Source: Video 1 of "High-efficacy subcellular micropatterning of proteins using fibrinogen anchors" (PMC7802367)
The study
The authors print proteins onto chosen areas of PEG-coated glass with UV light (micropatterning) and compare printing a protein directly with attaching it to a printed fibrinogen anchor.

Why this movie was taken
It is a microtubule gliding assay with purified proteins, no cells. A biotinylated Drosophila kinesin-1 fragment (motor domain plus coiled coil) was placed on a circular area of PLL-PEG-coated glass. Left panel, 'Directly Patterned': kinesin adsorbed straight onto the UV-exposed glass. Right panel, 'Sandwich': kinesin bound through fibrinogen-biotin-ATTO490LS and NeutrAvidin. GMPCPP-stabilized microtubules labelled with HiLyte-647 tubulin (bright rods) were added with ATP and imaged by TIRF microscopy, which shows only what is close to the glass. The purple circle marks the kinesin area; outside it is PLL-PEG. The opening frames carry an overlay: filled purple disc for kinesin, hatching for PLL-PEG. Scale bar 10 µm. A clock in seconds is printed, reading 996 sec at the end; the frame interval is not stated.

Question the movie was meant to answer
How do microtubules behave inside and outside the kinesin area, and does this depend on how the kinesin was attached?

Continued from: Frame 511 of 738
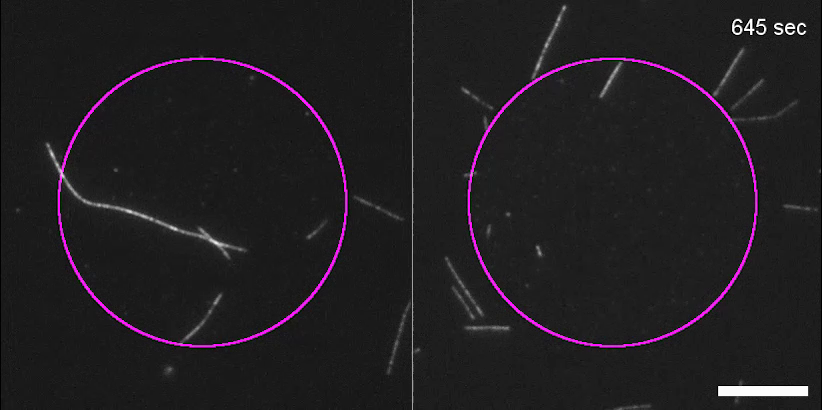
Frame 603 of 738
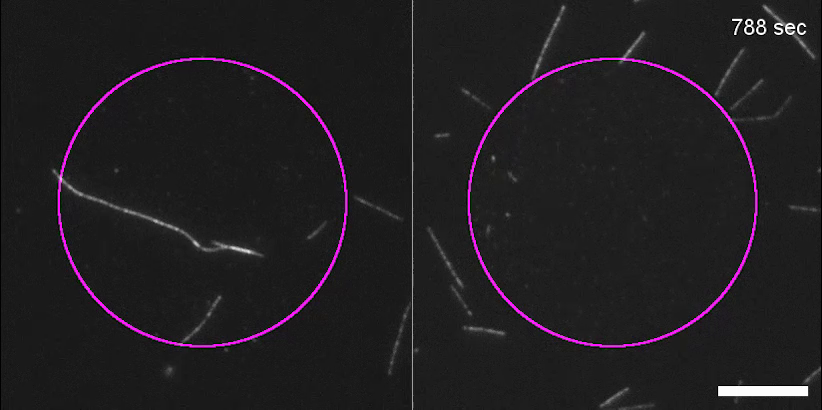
Directly adsorbed kinesin now shows that it can generate force, but delivers little transport. The long microtubule's outer end is drawn in over the rim by about 2 µm, and the inner tip advances by a similar amount in 143 seconds, fastest near the end. It kinks where it crosses the short central filament by 660 seconds. Between 688 and 695 the kink springs open as the short filament swings into near alignment, so the crossing was probably what resisted. By 741 a new buckle has formed just behind it. Some motors probably push from behind while damaged motors, or the short filament, resist ahead; the neighbouring filaments stay put.

Sandwich kinesin both clears its area and takes a filament back. The filament near the upper rim moves outward at about 0.1 µm per second and halts by 692 with its trailing end at the rim, as expected when motors run out beneath it. The rod stalled across the left rim drifts off over PLL-PEG by 698. The broken-off rod travels roughly 10 µm, turns back, then lingers near the left rim. A short rod parked just outside the upper left rim is drawn in from about 735 seconds and passes it, so rim motors can catch a filament from PLL-PEG and pull it inward. Filaments still arrive outside, so accumulation there is not solely ejection.

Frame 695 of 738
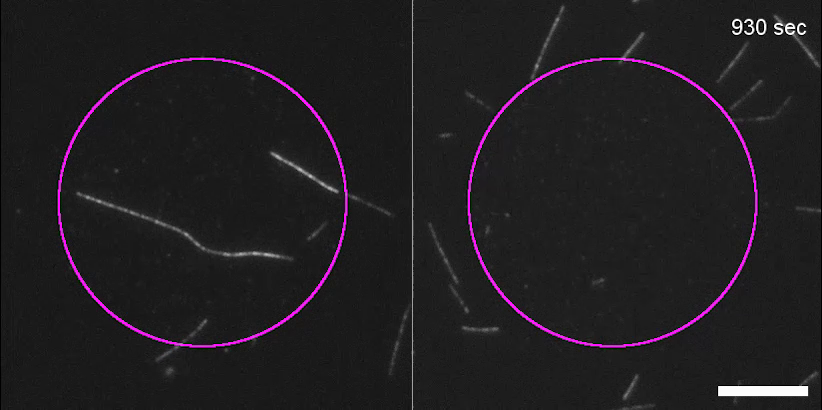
Directly adsorbed kinesin now delivers slow but real transport. The long microtubule's outer end is drawn 3.7 µm inward, fully over the kinesin, while its inner tip advances by a similar amount, at about 0.025 µm per second. Its buckle opens out as the front moves, suggesting that resistance ahead eased. By 930 seconds the short central filament is no longer distinct, so it has detached or aligned with the long one. The lower filament, nearly still until 884 seconds, slides about 2.5 µm outward across the rim, so motors here can also start ejecting filaments. Another, first a spot inside the right rim, lands by 848 and barely moves after 884. Capture still outpaces removal, probably because damaged motors drag on active ones.

Sandwich kinesin stays nearly clear. The rod drawn in from PLL-PEG travels about 15 µm across the area, peaking near 0.3 µm per second, roughly ten times faster, before pausing from about 902. Its stops and turns suggest few motors engage such a short lattice. The rod that had lingered near the left rim never restarts; it stays as a compact spot and vanishes between 850 and 853 seconds, too suddenly for gliding, so it probably detached. The older 1 µm rod is still fixed.

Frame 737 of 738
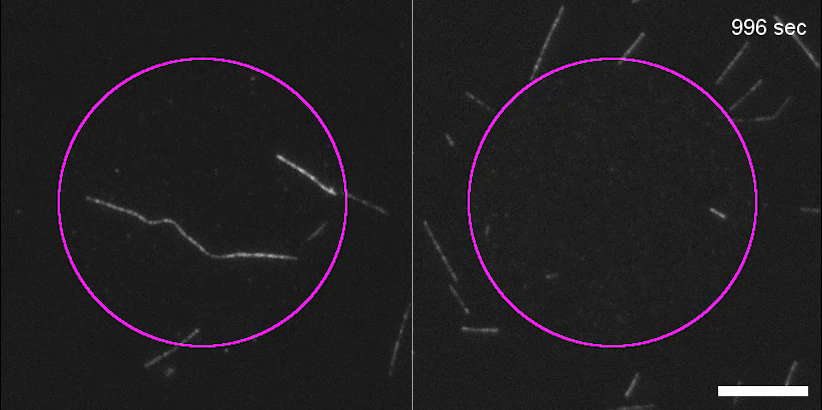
Directly adsorbed kinesin still pushes against its own resistance. The long microtubule's rear advances about 1.2 µm in 66 seconds, but its front only about 0.5 µm, so a new buckle grows in its rear third. The resistance I thought had eased therefore persists, probably as motors that bind without stepping well. The lower filament slides about 1.4 µm further out, near 0.02 µm per second, while the short faint one barely moves.

Sandwich kinesin stays fast. A 2 µm rod, absent at 974 seconds, lies at the right rim by 984 and glides about 3.5 µm inward by 996, near 0.3 µm per second. Outward movement is thus no preference of the motors: polarity sets heading, and filaments stop where motors end. The other short rod swivels in place until 965, then travels about 5 µm, as expected when few motors hold it.

Over PLL-PEG, most filaments stay parked and some swivel. Overall, both attachments bind microtubules, but the sandwich preserves stepping far better.

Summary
Anchored kinesin-1 binds microtubules arriving from solution and, using ATP, pushes them along until their trailing ends run out of motors. Little landed at first; by 38 s a filament had come down beside the sandwich rim.

On directly adsorbed kinesin, filaments landed by 72 and 178 s but hardly moved, and a roughly 25 µm one settled by 501 s. It later crept at about 0.025 µm per second, buckling along its length, while the lower filament slid partly off after 884 s. The motors there therefore generate some force, probably against damaged or badly oriented neighbours.

On the sandwich, a filament glided about 16 µm between 237 and 356 s and was outside by 449 s. Another landed by 517 s and had left by 645 s. One whose front caught at the rim buckled by 498 s, then recoiled outward when its rear left the motors. Another kinked near 486 s and apparently broke; its rear piece was ejected and its front piece became a wandering rod. Short rods paused, turned and ran at up to 0.3 µm per second, one of them drawn back in from PLL-PEG. At 996 s the interior held only short rods, with many filaments outside.

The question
The movie answers this partly: clearly for behaviour, less so for cause. Sandwich kinesin carries microtubules across its area and ejects them (frames 233–511), and still transports late arrivals (frame 737). Directly adsorbed kinesin captures and holds them, moving them roughly ten times more slowly (frames 419–737). Outside, filaments mostly park, though some slide or swivel without evident motors, so PLL-PEG reduces but does not abolish retention. Attachment therefore matters here, and the sandwich preserves stepping better. This fits other work in which kinesin adsorbed to unprotected glass denatures or lies with its heads blocked [PMC2586618]. However, this is one area of each type with few filaments, and motor density was not shown. Damage, poor orientation and sparse active motors cannot be separated.

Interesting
1. Filaments gather outside the sandwich rim, many pointing away from it, but few do outside directly adsorbed kinesin. Ejection explains some (confident), but others arrived unaided, and one parked rod was recaptured by the rim. Weak PLL-PEG adhesion or a crowding agent, if present, might retain them (guess). Tracking arrivals without ATP, and varying any crowder, would separate these sources.

2. Microtubules buckle on both surfaces. On the sandwich, a caught front resisted the motors (fairly confident), and one such filament apparently broke, as pinned leading tips do in other gliding assays [PMC9719553]. On directly adsorbed kinesin, the front lags the rear over the motor area itself, suggesting mixed active and non-stepping motors (moderate). Mixing known fractions of rigor-mutant kinesin into the sandwich should reproduce the slowing and buckling if so.

3. Even sandwich transport is uneven and well below the roughly 0.95 µm per second of another Drosophila kinesin-1 fragment on casein-coated glass [PMC3108588], and short rods pause and swivel. Few motors may engage a short lattice, some may resist others, or ATP may be limiting (uncertain). Measuring speed and pausing against filament length, motor density and ATP concentration would distinguish them.

